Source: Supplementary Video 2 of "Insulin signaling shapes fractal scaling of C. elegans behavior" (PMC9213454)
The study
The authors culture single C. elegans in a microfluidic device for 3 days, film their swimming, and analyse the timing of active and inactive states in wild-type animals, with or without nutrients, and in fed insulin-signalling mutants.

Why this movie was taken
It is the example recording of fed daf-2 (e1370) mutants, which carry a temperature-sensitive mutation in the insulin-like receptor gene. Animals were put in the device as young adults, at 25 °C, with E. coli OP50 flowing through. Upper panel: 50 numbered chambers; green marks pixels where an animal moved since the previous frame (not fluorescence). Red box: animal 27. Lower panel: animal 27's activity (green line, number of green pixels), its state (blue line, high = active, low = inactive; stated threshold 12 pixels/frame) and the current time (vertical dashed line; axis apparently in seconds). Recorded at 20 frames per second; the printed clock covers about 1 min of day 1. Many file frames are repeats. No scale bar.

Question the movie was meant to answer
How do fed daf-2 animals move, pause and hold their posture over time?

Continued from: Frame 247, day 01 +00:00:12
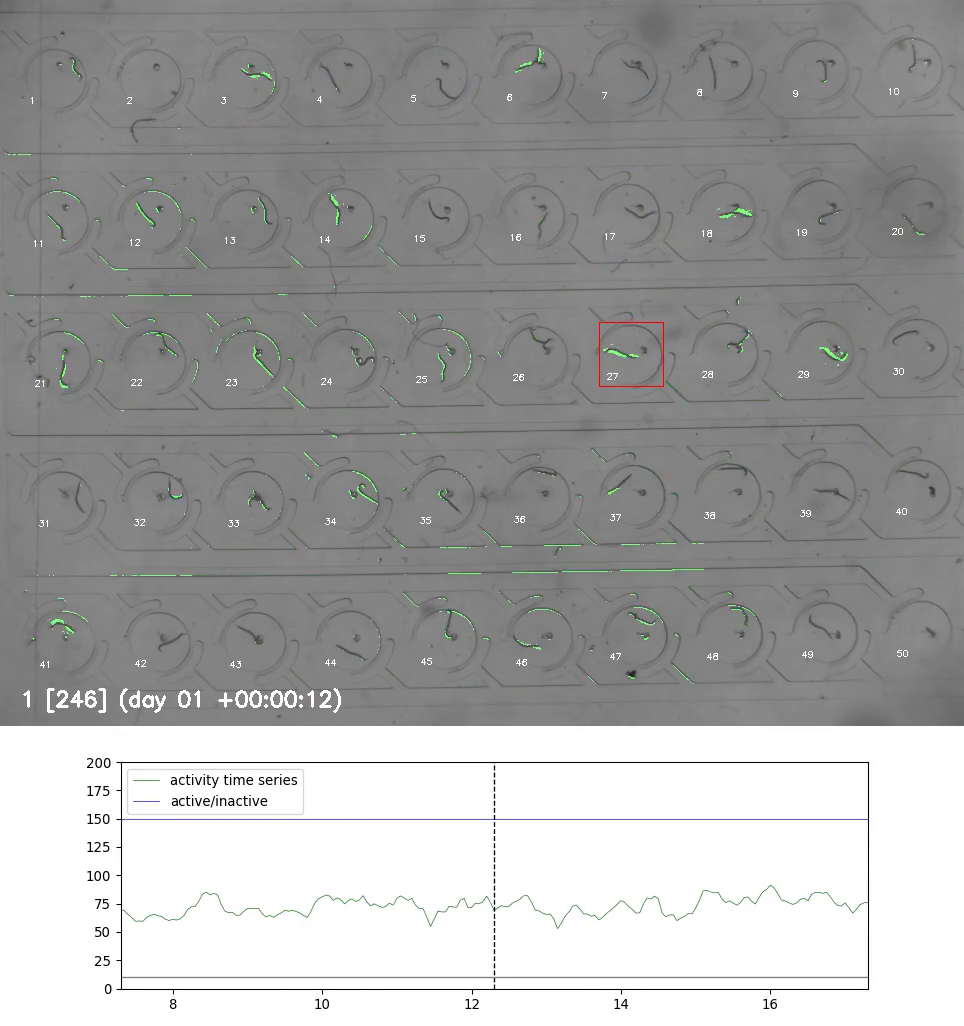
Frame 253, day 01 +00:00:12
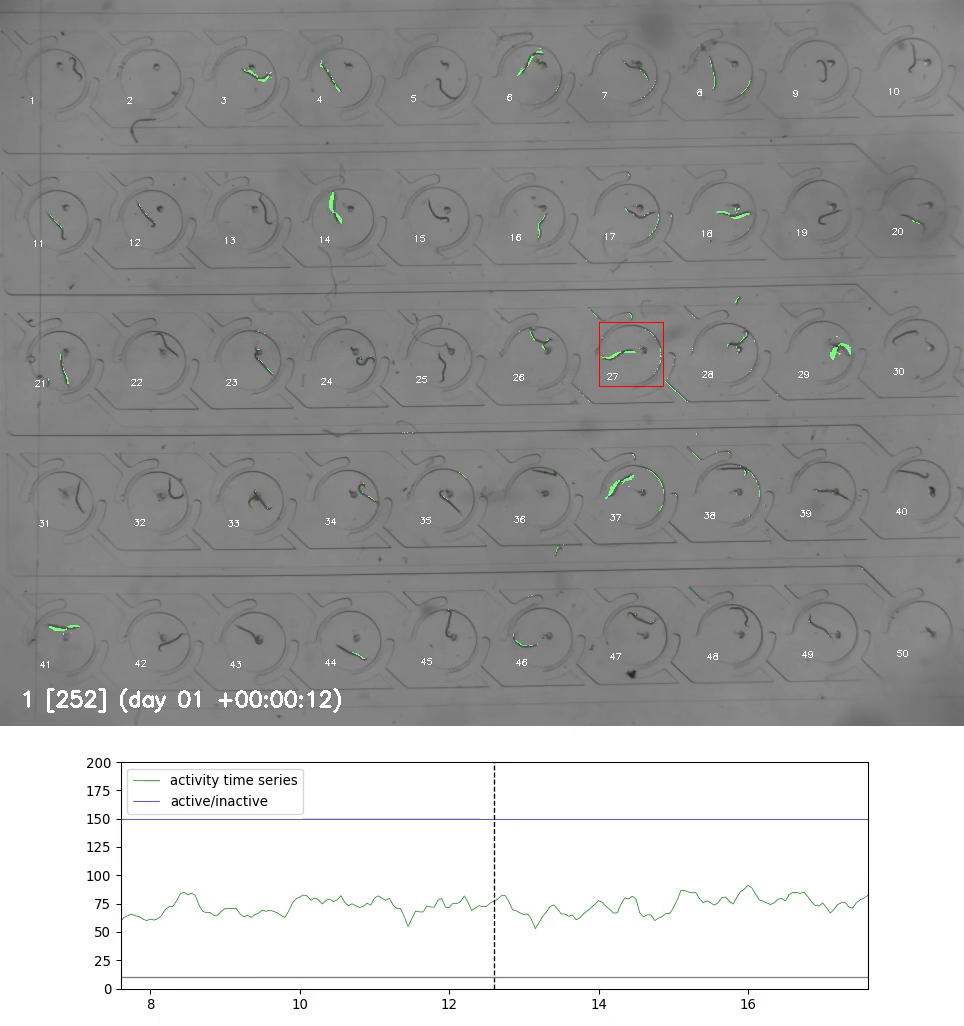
Worm 29 reverses its bend in about 0.3 s: its upward-opening crescent becomes a downward-opening arch, the clearest half-cycle of swimming so far. One muscle side probably relaxes as the other contracts. A half-cycle of 0.3 s corresponds to about 1.7 cycles per second, close to the 1.5 measured for wild-type worms in bulk fluid (PMC2430527), so this daf-2 worm's rhythm generator seems to run near normal speed. Worm 20, moving only near one tip a moment ago, shows motion along more of its body and then less again, which favours a bend reversal over the fading drive I offered as an alternative. Worm 37 likewise goes from movement at one end to a whole-body bend, as if the bend spread along it, though it could be resuming from a pause.

Animal 27 passes through a shallow arch and tilts the opposite way, so its bout continues, with activity rising from about 70 to 78. Worm 4 becomes marked along its body while its wall stays unmarked, so it is probably starting to move again after about a second of rest. Worm 44 gains a few marks but keeps its posture, so it has not clearly woken.

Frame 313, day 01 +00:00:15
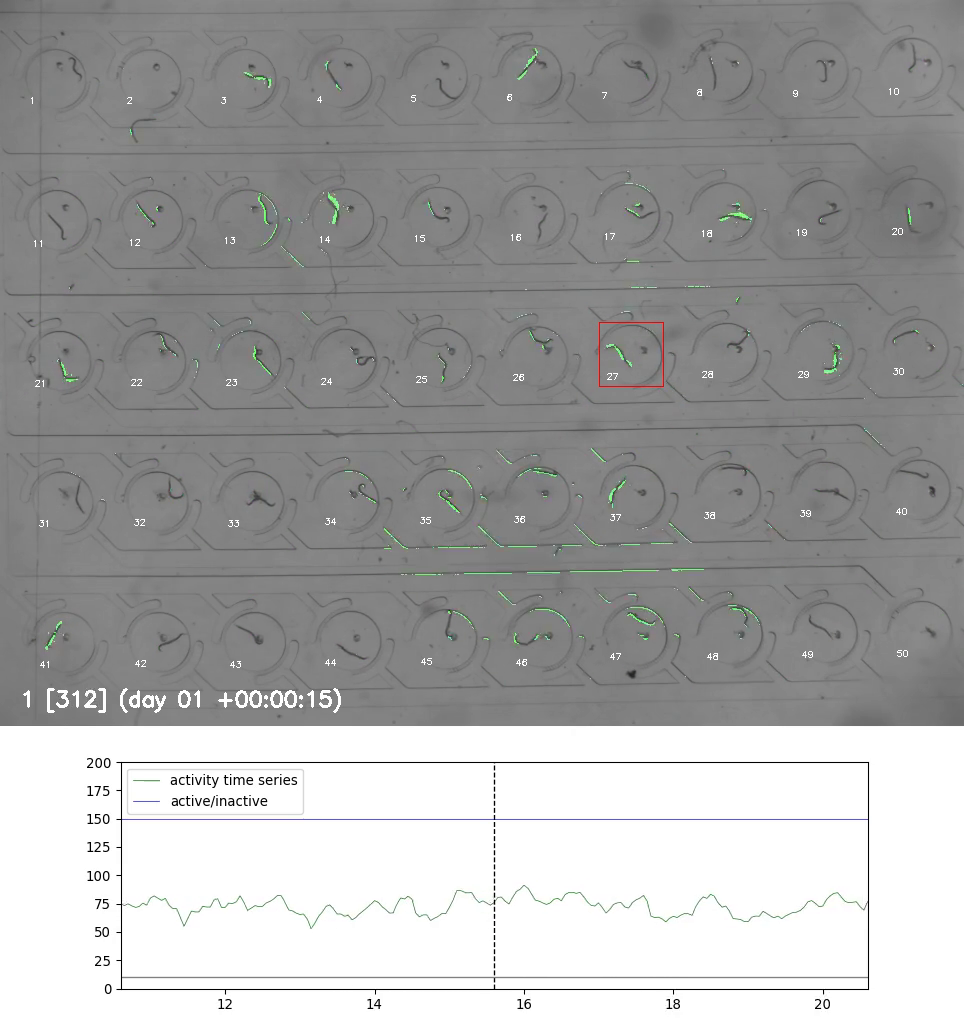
Worm 46 runs a short bout, pauses for about half a second, and starts again. It rebends through hooks and slanted shapes from about 13.1 to 14.6 s, lies motionless in an upward-opening curve from about 14.9 to 15.3 s, and by 15.6 s is drawing one end into a hook. Earlier work on wild-type worms describes such brief motionless holds of a bent posture within swimming as 'posing' (PMC7478975). The quick restart suggests that drive was withheld rather than muscle exhausted, though a prolonged bend reversal would look similar.

Worm 4 is swimming again in short, interrupted bends from about 12.6 s, moving between slants and curves, so its long stillness was reversible. Worm 44 largely keeps its bend.

Animal 27 swings from a nearly level wave to a bent, oppositely tilted form. Its activity dips to about 53 near 13.1 s, then recovers to 75–87, and the plot shows its bout lasting past 20 s. Worms 12, 13, 35 and 47 are marked together with the walls but keep their postures, so they have not clearly woken.

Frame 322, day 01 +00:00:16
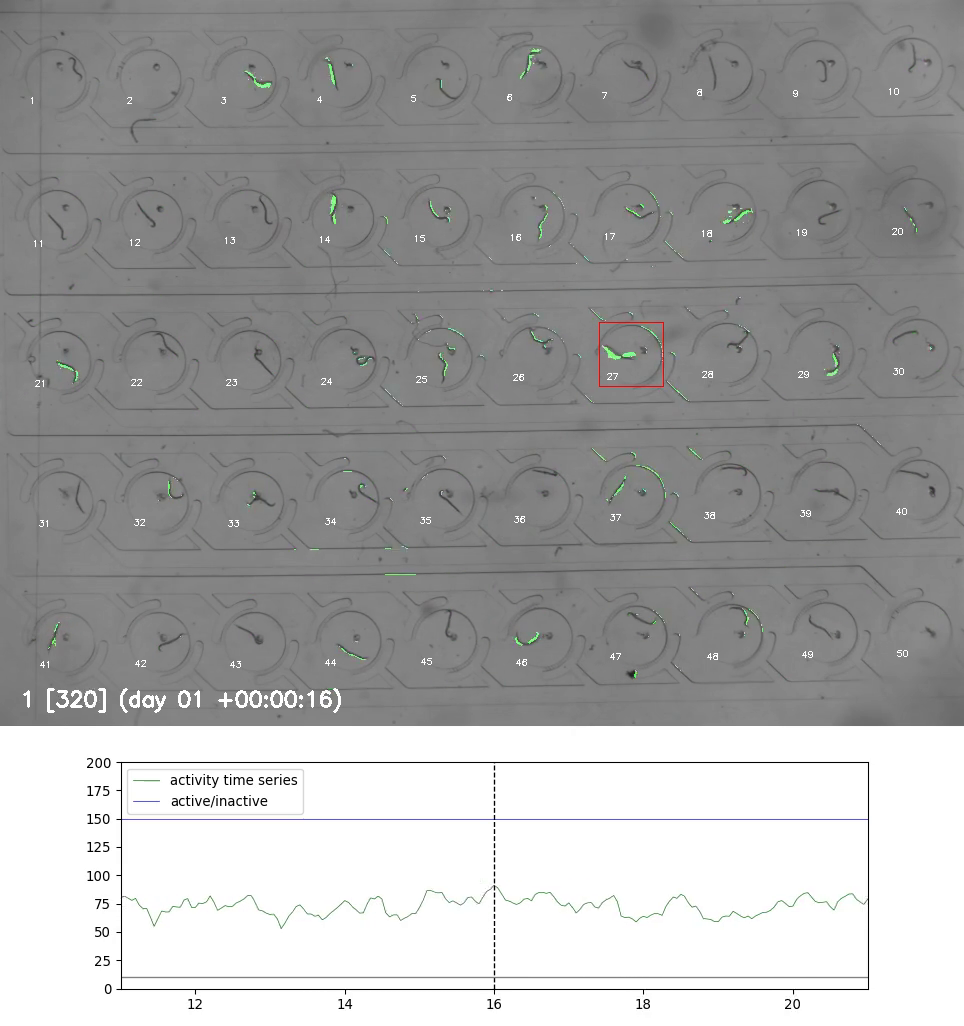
Animal 27 reverses its bend within about 0.4 s: its downward-opening arch flattens into a nearly level wave and then becomes an upward-opening curve. The broad patches along its body at the end show a large displacement, and its activity peaks near 91 pixels. Contraction has probably passed from one muscle side to the other, and the plot shows the bout continuing through 21 s.

Worms 3 and 21 also reverse their bends, but 21 ends in an arch as 3 and 27 end in upward-opening curves. This lack of synchrony, beside resting worms that keep their shapes, suggests each swimmer is driven by its own motor circuit rather than by shared flow.

Worm 4 straightens its curve, so its renewed movement continues. Worm 46 is out of its pause: it deepens its curve into a U, first at the ends and then along the whole body, as whole-body drive takes hold again. Worms 15, 16, 25 and 34 gain or lose marks without changing posture, so they have not clearly woken.

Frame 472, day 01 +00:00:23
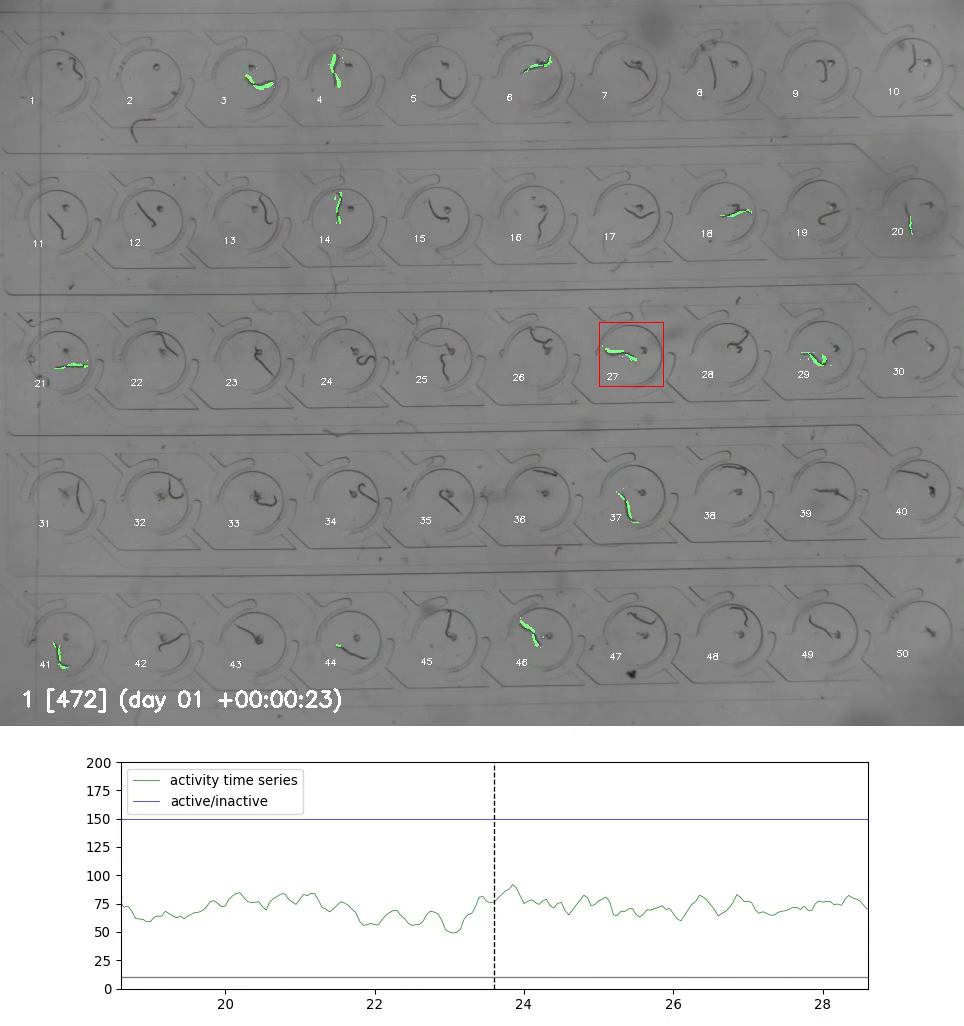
Worm 46 keeps swimming after its half-second pause. It passes through arches and upward-opening curves, falls still for a moment in a curve near 21.4 s, and ends in a steep S-shape, so unequal dorsal and ventral bends may be turning it. Worm 44 holds its slant almost without movement from about 16 to 23.5 s, then moves near one tip. This may be a local movement during rest or the start of waking.

Worm 33 changes shape without swimming: it slowly draws its body into a deep curve, with faint movement in short spells between about 19 and 21 s. Part of the body-wall muscle is probably shortening slowly while whole-body drive stays off, so a quiet worm need not be fully immobile.

About twelve worms, including 4, are swimming. Worms 5, 9, 16 and 34 keep their curves, extending their stillness to about 23 s, which fits sustained quiescence better than brief pauses.

Animal 27 dips to about 50 pixels near 23.1 s and quickly recovers, with its bout plotted to 28.6 s, so its command drive still appears uninterrupted.

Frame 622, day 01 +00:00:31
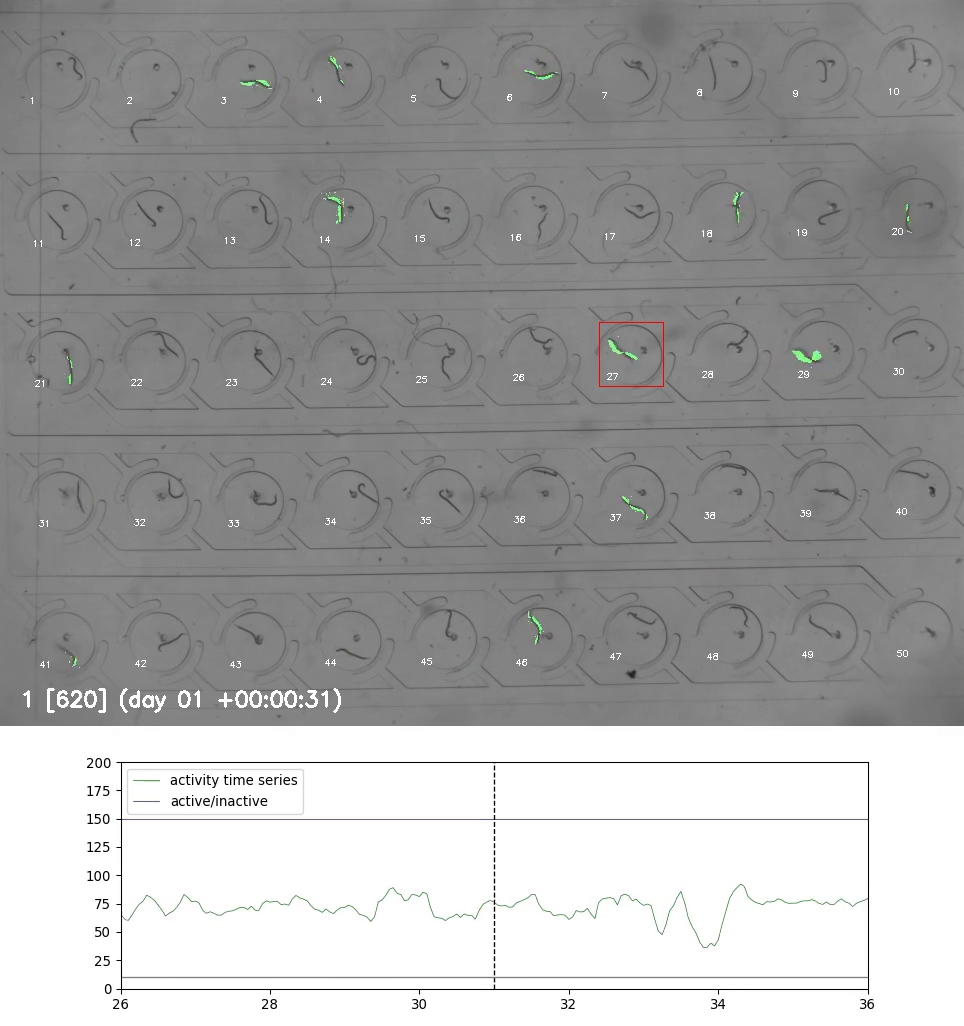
Worm 44 returns to rest. The movement near its tip at 23.6 s lifts that end and then ceases by 24.8 s, and it holds the resulting shallow curve in every view through 31 s. This favours a local movement during rest over the start of sustained waking. Its motor circuit can evidently produce a brief twitch without engaging whole-body swimming.

Worm 4 swims until about 28 s, winds into a tight hook and holds it motionless for about 0.4 s, then opens and swims on. Holding the deepest part of a bend and resuming in this way matches the brief posing described in wild-type worms (PMC7478975). Worm 46, by contrast, keeps rebending throughout, and 18 and 21 turn from nearly level to steep. Worm 41 ends with movement only near one end, which could be a bend reversal or fading drive.

Among quiet worms, 25 slowly draws its body into a stronger hook with hardly any detectable frame-to-frame movement, so muscle length is changing gradually during its rest. Worms 5, 9, 16 and 34 keep their curves, extending their apparent quiescence to 31 s.

Animal 27 stays at about 60–90 pixels. The plot ahead shows a dip to roughly 37 near 33.8 s, followed by rapid recovery, and it remains classified as active.

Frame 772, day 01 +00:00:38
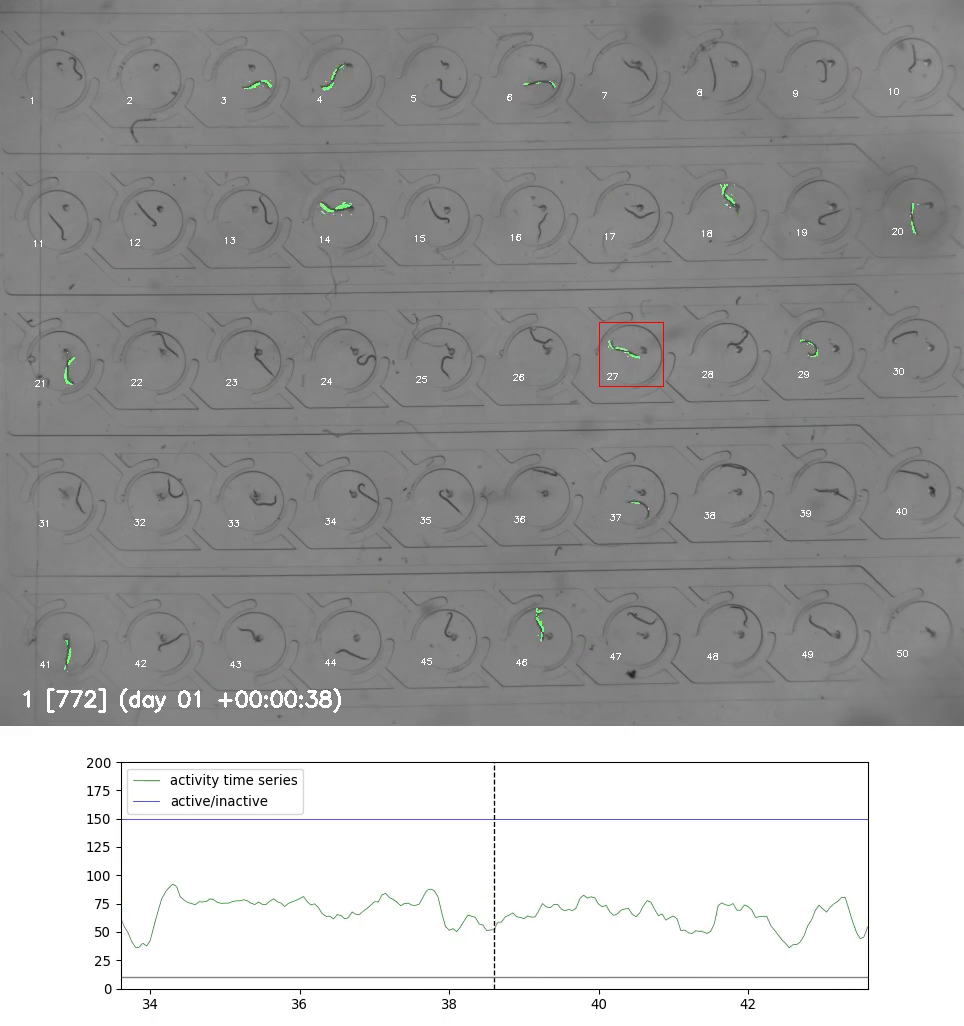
Several swimmers pause in a bent posture and then swim again, so their active states are interrupted rather than ended. Worm 4 coils into a ring, holds it motionless from about 34.8 to 35.3 s and is swimming again by 36 s. Worm 6 holds a shallow curve with hardly any movement from about 36.5 to 37.8 s, too long for a bend reversal, and worm 29 lies still near 37.7 s. Worm 21 slows in a hook near 37.2 s and moves again within half a second. Worm 41 moves along most of its body, favouring a bend reversal over the fading drive I suggested.

Animal 27 falls to about 37 pixels near 33.8 s while it makes an unusually deep and slow bend: it bends to one side, then to the other, and stays on that second side for about 0.7 s, against roughly 0.25–0.3 s for its usual half-cycle, folding into a U before activity reaches about 92. It lies steeply afterwards, so this was probably a turn made by prolonged contraction of one muscle side rather than a loss of drive. It then stays near 65–85 until 37.8 s and drops to about 50, still well above threshold.

Worm 43, straight and quiet so far, begins to bend one end near 37 s. Worm 44 nearly keeps its shallow curve, extending its rest to about 14 s, and worms 9, 16 and 34 hold their postures, so the neighbouring swimmers have not visibly roused them.

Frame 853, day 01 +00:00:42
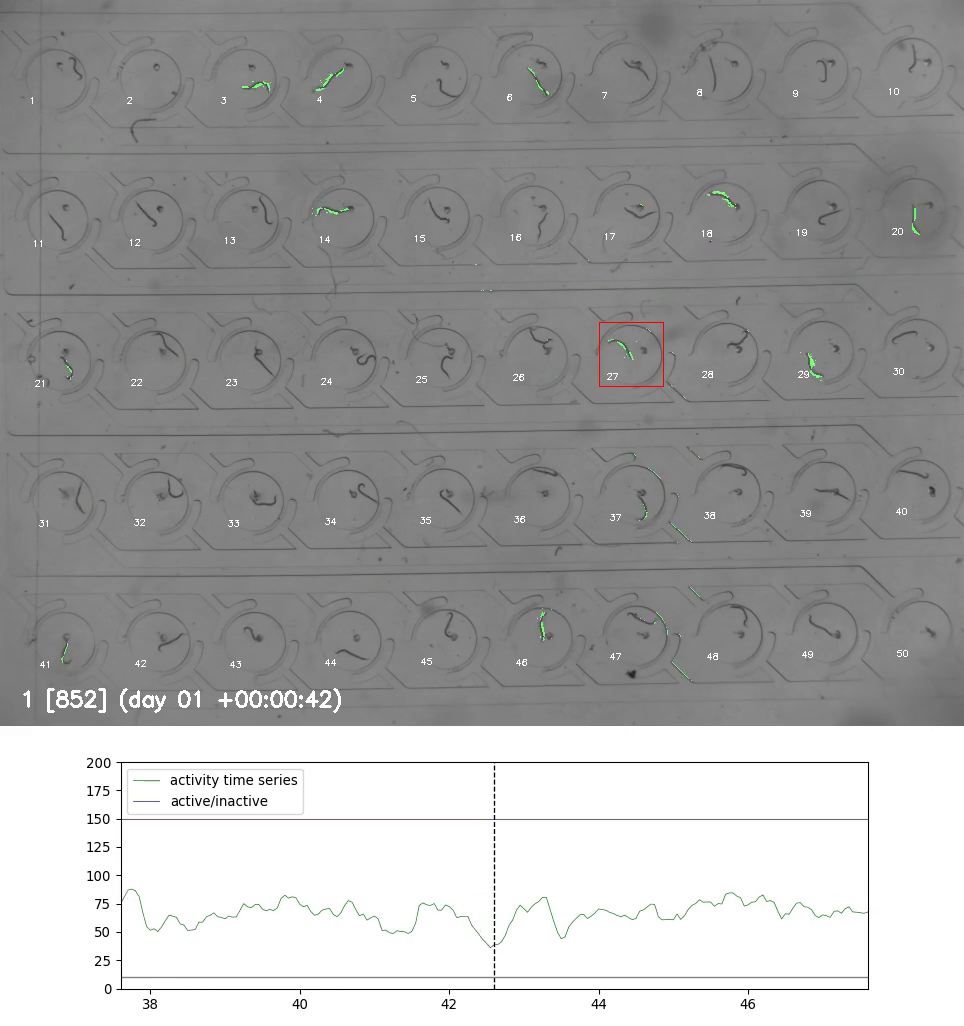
Animal 27's swimming slows twice without switching off. Its activity falls to about 50 pixels near 41.2 s, recovers, and reaches about 37 near 42.6 s. At this second trough it is building an arch, with movement still visible along its body, and its last half-cycle has stretched to about 0.7 s, more than twice its usual length. A slow, deep bend toward one side therefore explains this dip better than a loss of drive. The worm has passed from a slant to steep and back to nearly level, so such bends may also turn it. The plot shows recovery within a second and activity to 47.6 s.

Other swimmers stop more fully. Worm 20 is motionless from about 38.9 to 40.1 s and moves little until 41.5 s, worm 6 slowly hooks one end with only faint movement near 40.5 s, and worm 29 winds into a coil near 41.5 s and then unwinds. Worm 37 goes from a shallow arch to a steep curve, and worm 18 keeps rebending.

Among resting worms, 43 draws one end into a progressively tighter hook, probably a slow local contraction that never engages the swimming circuit. Worm 44 keeps its curve, extending its rest to about 18 s. Worm 42's brief marks near 41.9 s accompany wall marks and no posture change, so it has not clearly woken.

